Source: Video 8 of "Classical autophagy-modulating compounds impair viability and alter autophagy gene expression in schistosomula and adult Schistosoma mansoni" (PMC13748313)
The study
The authors expose cultured schistosomula (juvenile larvae, made by mechanically removing the tails of cercariae) and adult worms of the blood fluke S. mansoni (BH strain) to rapamycin, bafilomycin A1, chloroquine, wortmannin or spautin-1, and assess viability, morphology, motility and autophagy gene expression.

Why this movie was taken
It is one of eight videos of schistosomula after 120 h in vitro, each under a different condition. Here the larvae, cultured for 3 days before treatment, were incubated with auranofin at 10 μM, the reference control compound of the schistosomula assays. Other videos show medium only, DMSO and the test compounds. Single panel, transmitted light, inverted microscope, 10× magnification according to the methods; no fluorescent marker is described for these videos, so the pink background is not a reporter. No clock or scale bar is visible; frame interval and real duration are not stated.

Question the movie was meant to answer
What do the shape, internal appearance and movement of schistosomula look like after 120 h in auranofin?

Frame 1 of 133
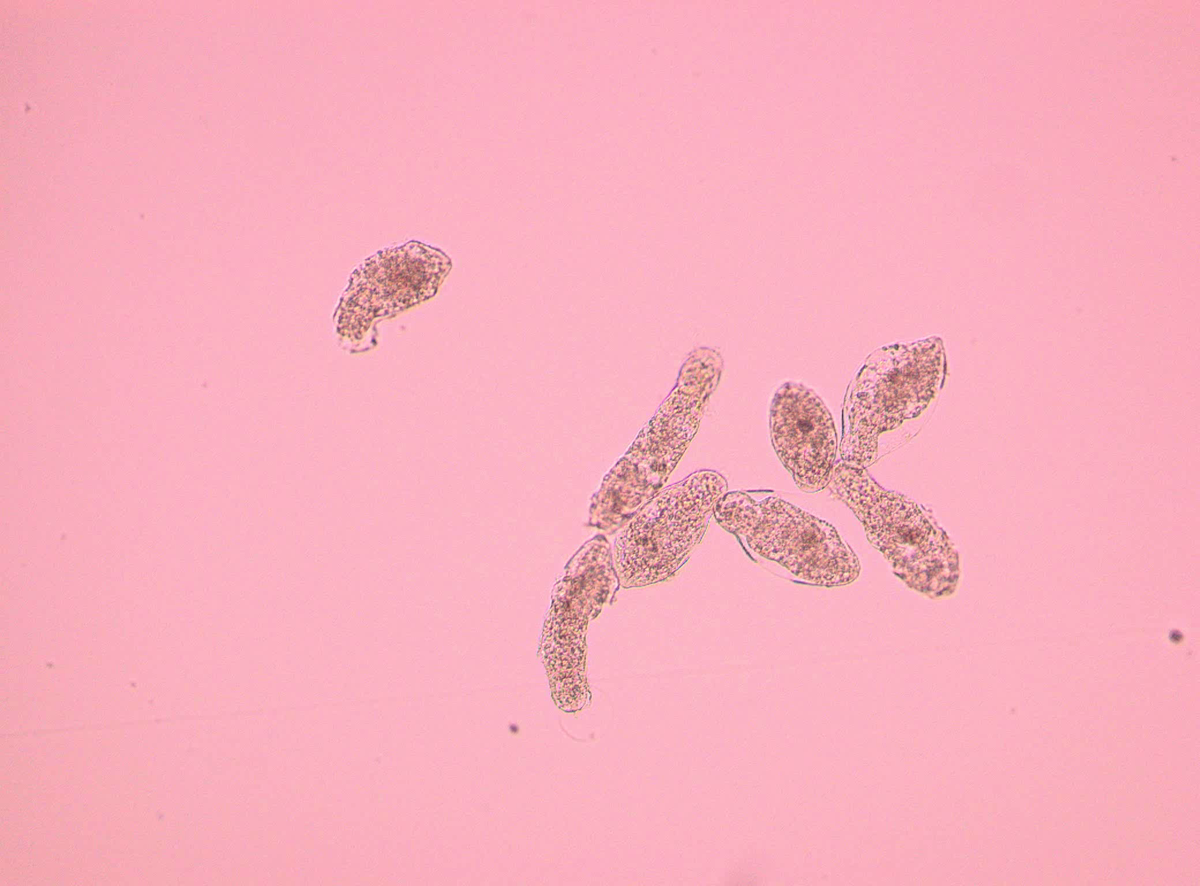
Schistosomula are blood fluke larvae that have shed the cercarial tail and are remodelling for life inside a host. Each is wrapped in a tegument, a continuous syncytium that takes up nutrients and controls ion and water exchange. Beneath it, circular and longitudinal muscles lengthen and shorten the body, so healthy larvae in culture typically look translucent and keep changing shape. Auranofin, a gold compound, is known from other work to inhibit thioredoxin glutathione reductase, the enzyme on which schistosomes rely for both thioredoxin and glutathione reduction. Losing it should let oxidative damage accumulate in tegument, muscle and nerve; the movie asks what remains after 120 h.

The eight larvae here already look badly damaged. Their interiors are coarsely granular throughout, with a darker central mass in several, and I cannot confidently pick out gut or suckers. In at least two, a thin envelope stands clear of the body, which suggests the outer surface has separated from underlying tissue, through tegument blistering or shedding of surface membrane. Other outlines are ragged, with faint wisps attached. Bodies range from short ovals to long, bent forms, but a single frame cannot separate active contraction from fixed posture, so viability depends on whether they move.

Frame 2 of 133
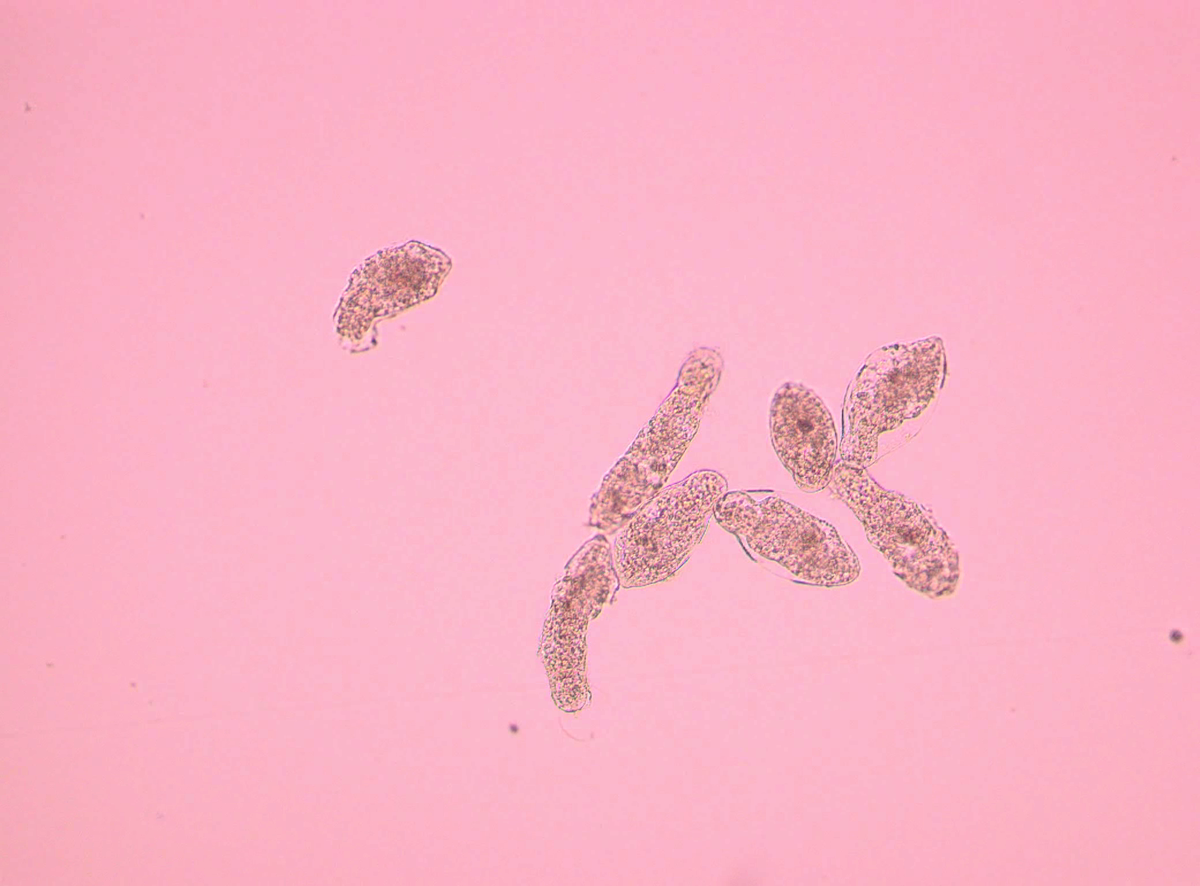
None of the eight larvae visibly contracts, bends or changes length between these two frames. Each keeps its outline, and the dark central masses and the lifted envelopes stay where they were, so neither the body wall muscles nor the contents beneath them show any displacement.

This fits larvae whose neuromuscular system has stopped working, but it is weak evidence so far. The two frames are consecutive and the interval is not stated; if it is a fraction of a second, even a living schistosomula could look still between slow contractions. The bent and elongated postures could therefore still be either a pause or a fixed final shape. Stillness sustained across the remaining frames would favour paralysis or death, and motility alone would not separate those two.

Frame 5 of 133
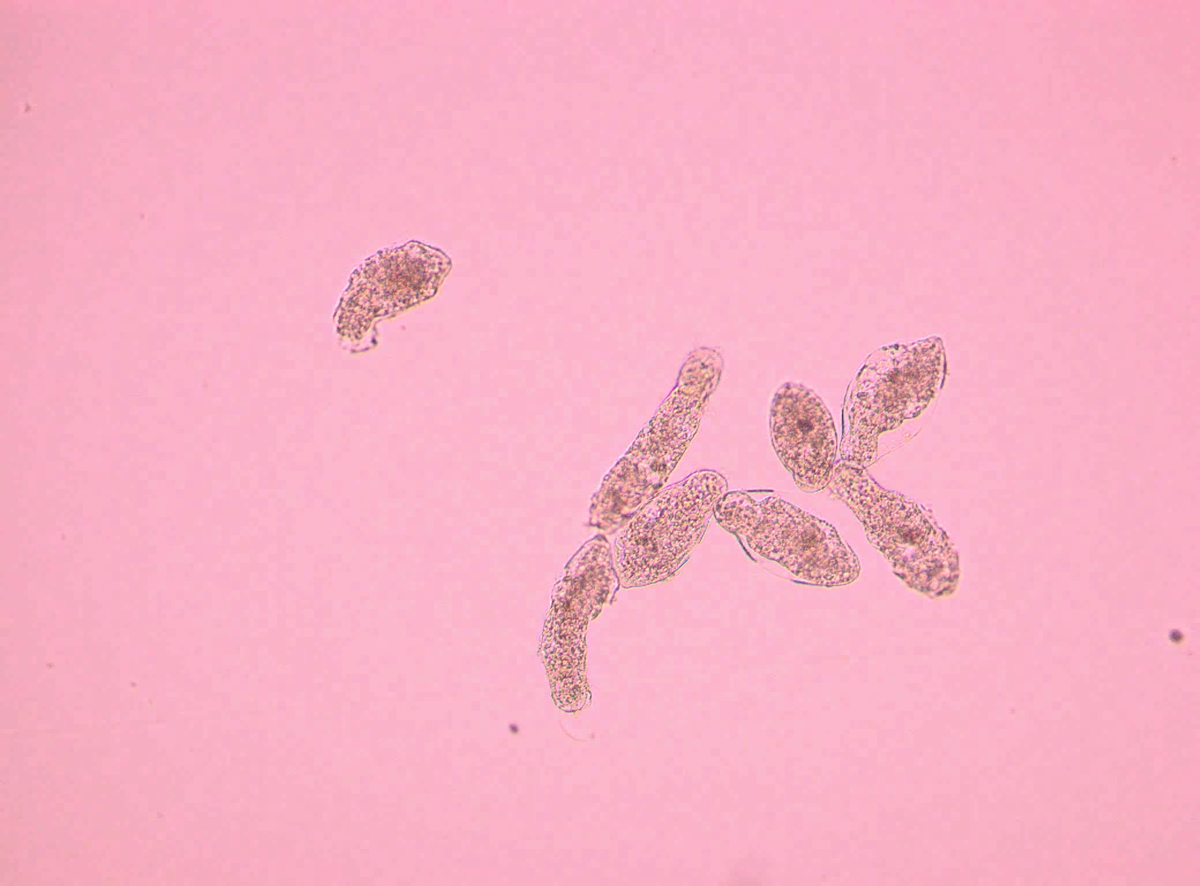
The eight schistosomula remain motionless through this interval: no body lengthens, bends or narrows, and the dark central masses keep their positions inside the granular tissue. Seven of them lie close together, several touching end to end or side by side, so a contraction in one would probably nudge a neighbour or stir the loose wisps at its surface. Neither happens, which makes weak local twitches less likely as well as whole-body movement.

The lifted envelopes neither swell nor collapse, so any tegument damage is not visibly advancing here. That suggests the movie is recording the outcome of injury built up earlier in the 120 h exposure, though with only a few frames of unknown spacing, slow deterioration would be missed. The stillness still fits either paralysis or death.

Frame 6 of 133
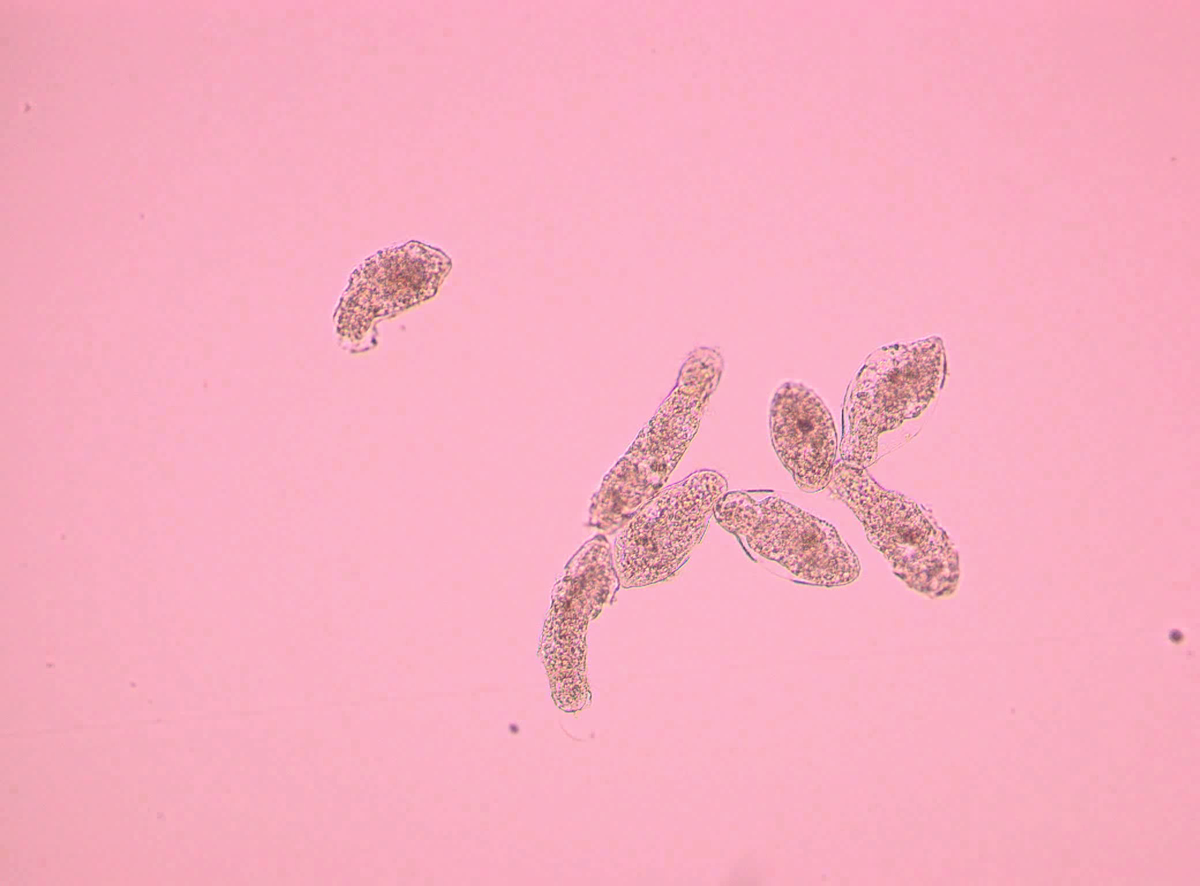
The larvae show no muscle activity over this single-frame step: all eight hold the same length, curvature and points of contact with their neighbours, and the dark internal masses stay in place. The granules look slightly crisper, but this happens across the whole image at once, so it reflects image compression rather than a change in the tissue.

The lifted envelopes also hold their shape. In the larva with the broadest one, a thin, slack sheet bridges the concave side of the body, with clear space and only a few specks beneath it. That could be surface membrane pushed off by fluid entering through a failing tegument, or left behind as the tissue shrank; a static view cannot tell which. One more still frame adds little to the case for paralysis or death, which needs the longer run of frames.

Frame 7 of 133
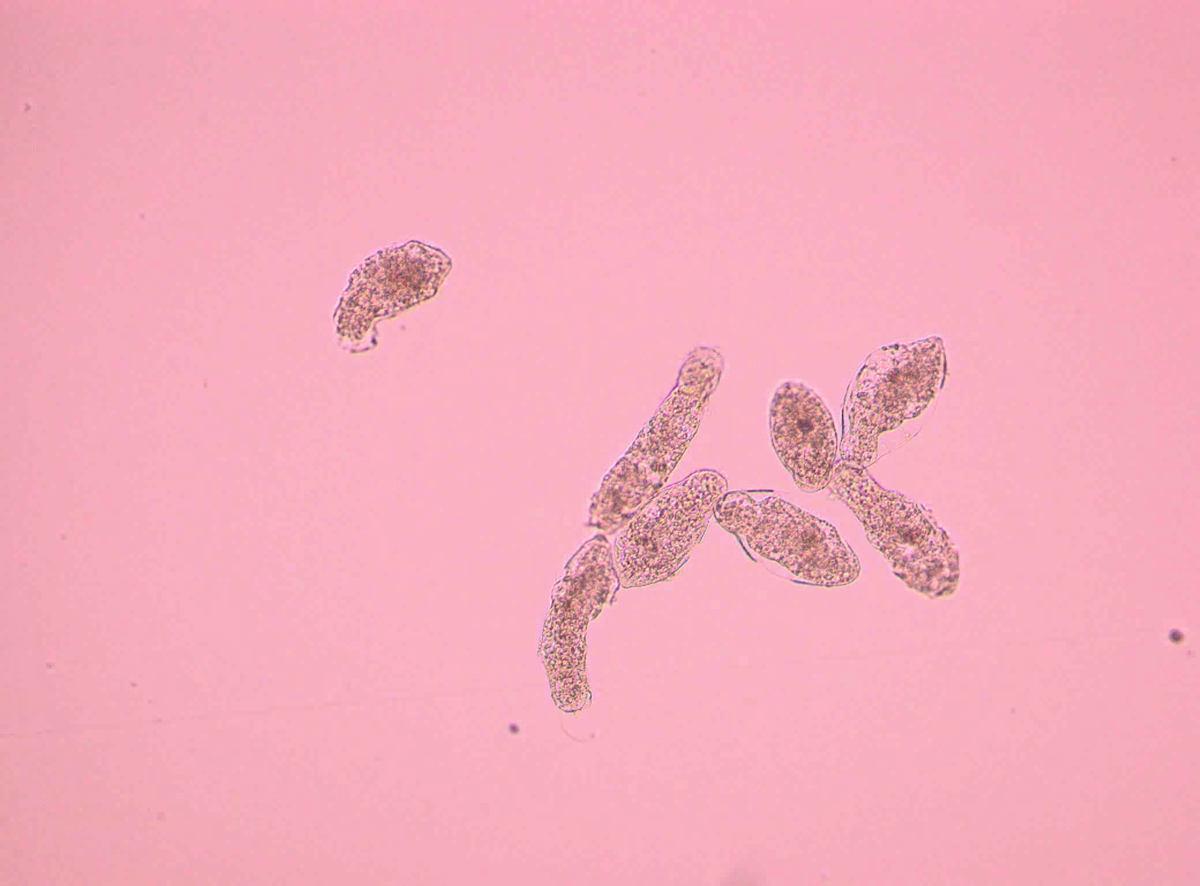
The schistosomula again show no movement: all eight keep their length, bends and contacts, and the dark internal masses stay put.

The solitary larva is informative because it touches no neighbour, so crowding or entanglement cannot explain its stillness. Its granular tissue stops short of the narrower end, where a thin, partly broken rim encloses a clear pocket. The tegument has probably separated from the tissue there, as in the larvae with lifted envelopes, although I cannot tell whether this end is anterior or posterior. The pocket keeps its shape, and no granules visibly spill from it, so there is no sign of active rupture over this step. Damage in both isolated and clustered larvae fits a general effect of the treatment. In the medium and DMSO videos nearly all larvae are translucent and mobile, which supports that, although one larva in medium is also dark, coarsely granular and still. This appearance therefore probably marks a dying or dead larva rather than auranofin in particular.

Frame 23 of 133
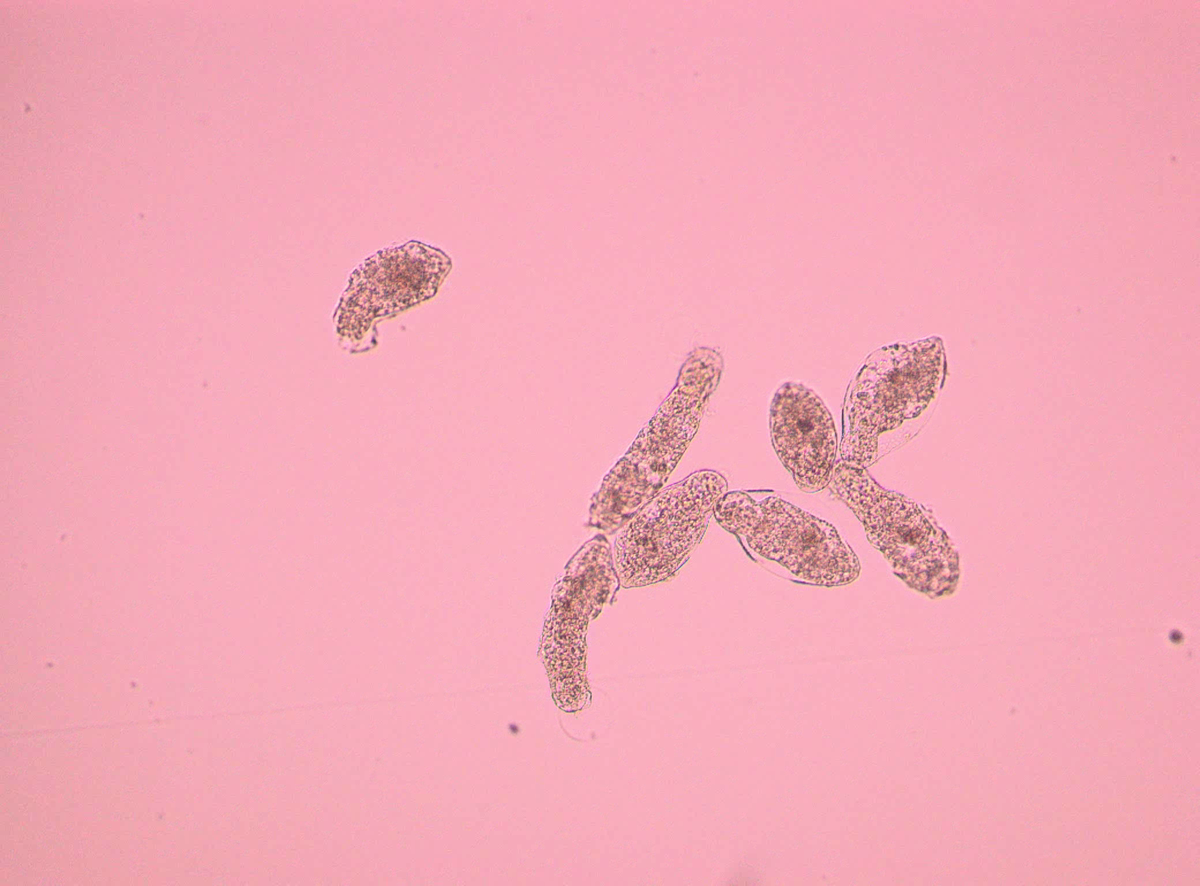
All eight schistosomula stay motionless over this longer stretch, about a sixth of the recording, with no body shortening, bending or change of contact. Living larvae contract independently, and nearly every larva in the medium and DMSO videos changes posture within a similar run of about twenty frames. Eight simultaneous pauses are therefore unlikely, and lost motility becomes the better reading, if the videos share a frame interval, which is not stated.

The fixed shapes add something about the muscle. Praziquantel, in other work, drives calcium-dependent contraction and leaves worms shortened. Here short ovals lie beside long, narrow bodies, which argues against one shared, sustained contracture. More probably each larva lost the ability to contract and kept whatever posture it had, perhaps altered by swelling or shrinkage of damaged tissue. Energy failure after oxidative damage could do this, but the movie does not test it.

The dark masses and lifted envelopes also hold still, so neither gut movement nor further tegument breakdown is visible.

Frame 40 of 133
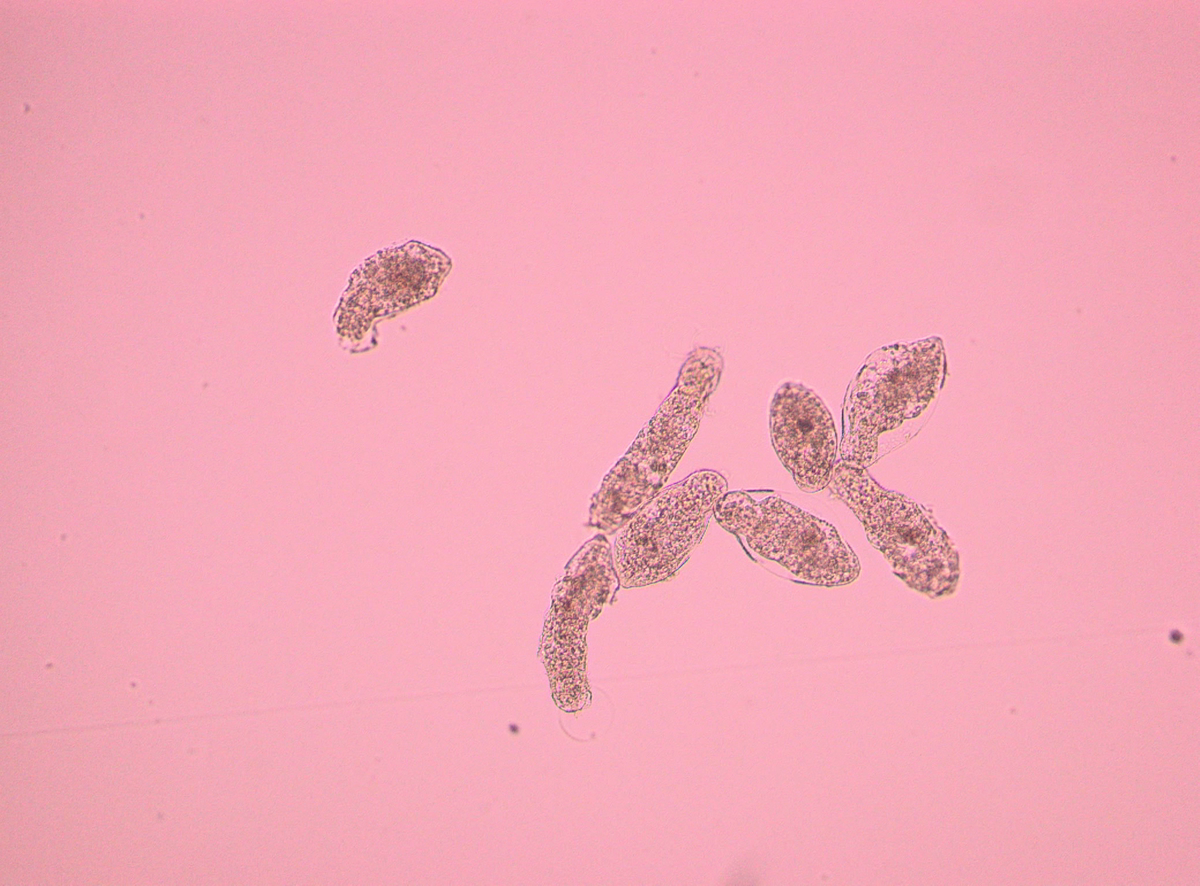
The larvae still show no muscle activity: all eight keep their length, bends and contacts. The stillness now covers nearly a third of the recording, which strengthens the case for lost motility without separating paralysis from death.

The curved larva at the lower end of the cluster adds to the picture of tegument damage. A thin, almost circular outline, wider than the body, surrounds its free tip and encloses clear space, so it is probably a membrane bleb or a loop of shed surface membrane. Granules do not fill it, which suggests fluid beneath a lifted membrane rather than tissue spilling out. Its visible arcs already lay in the same place at the start of the recording and have not moved, so the structure formed earlier; it is only rendered a little more clearly now. The bright spots inside the long larva keep their positions and dim only with the whole field. They may be vacuoles or lipid droplets, but transmitted light cannot identify them or show whether autophagy is involved.

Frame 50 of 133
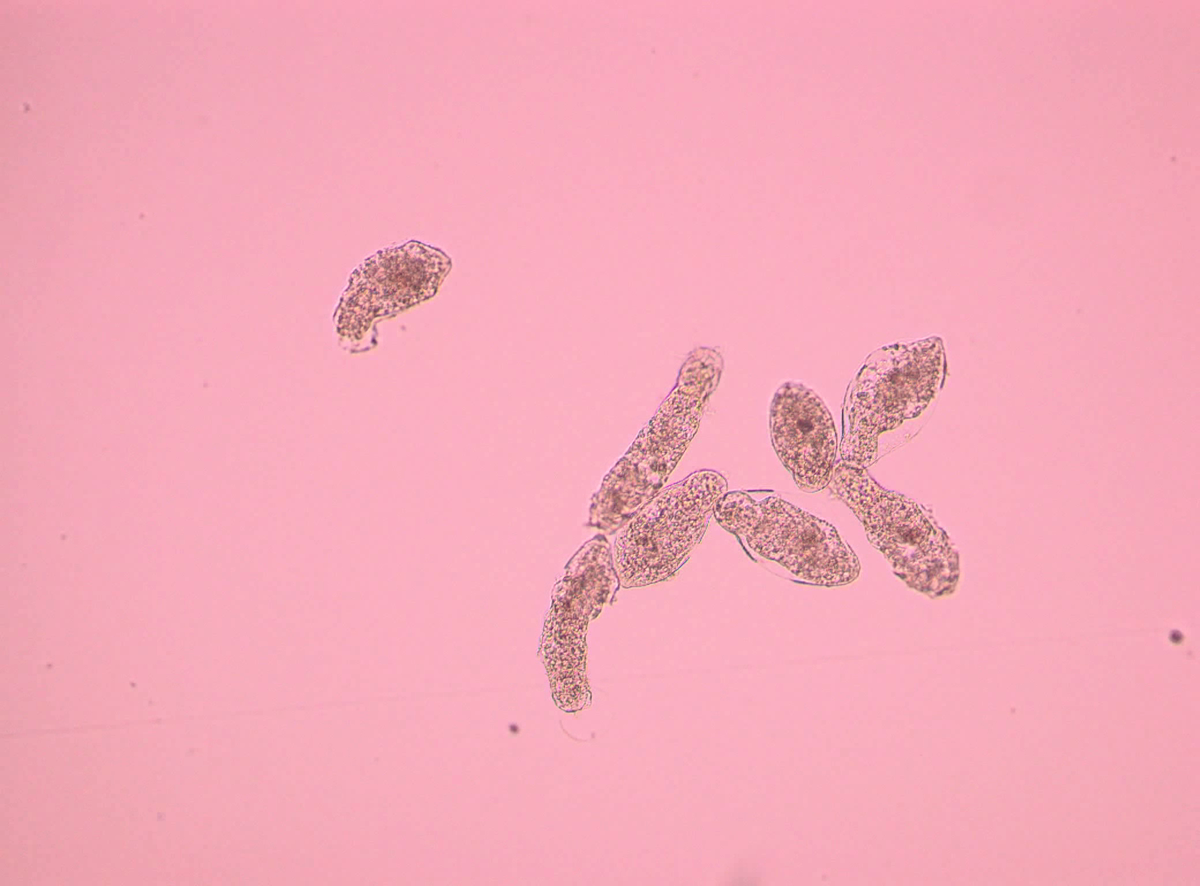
The schistosomula show no muscle activity over this interval. All eight hold their length, bends and contacts, and the solitary larva keeps both its outline and the clear pocket at its narrow end. With more than a third of the recording now covered, lost motility remains the best reading, though the unstated frame interval still limits it and paralysis cannot be told from death.

The rounded outline around the free tip of the curved larva has faded on one side, but its remaining lower arc has not moved and the tip beside it is unchanged. A bleb that had burst or collapsed should leave its membrane displaced or folded. Other faint detail, including a line in the empty medium, softens as well, so compression explains the fading. The lifted membrane there is therefore probably still in place, although it remains uncertain whether it is a closed bleb or an open loop.

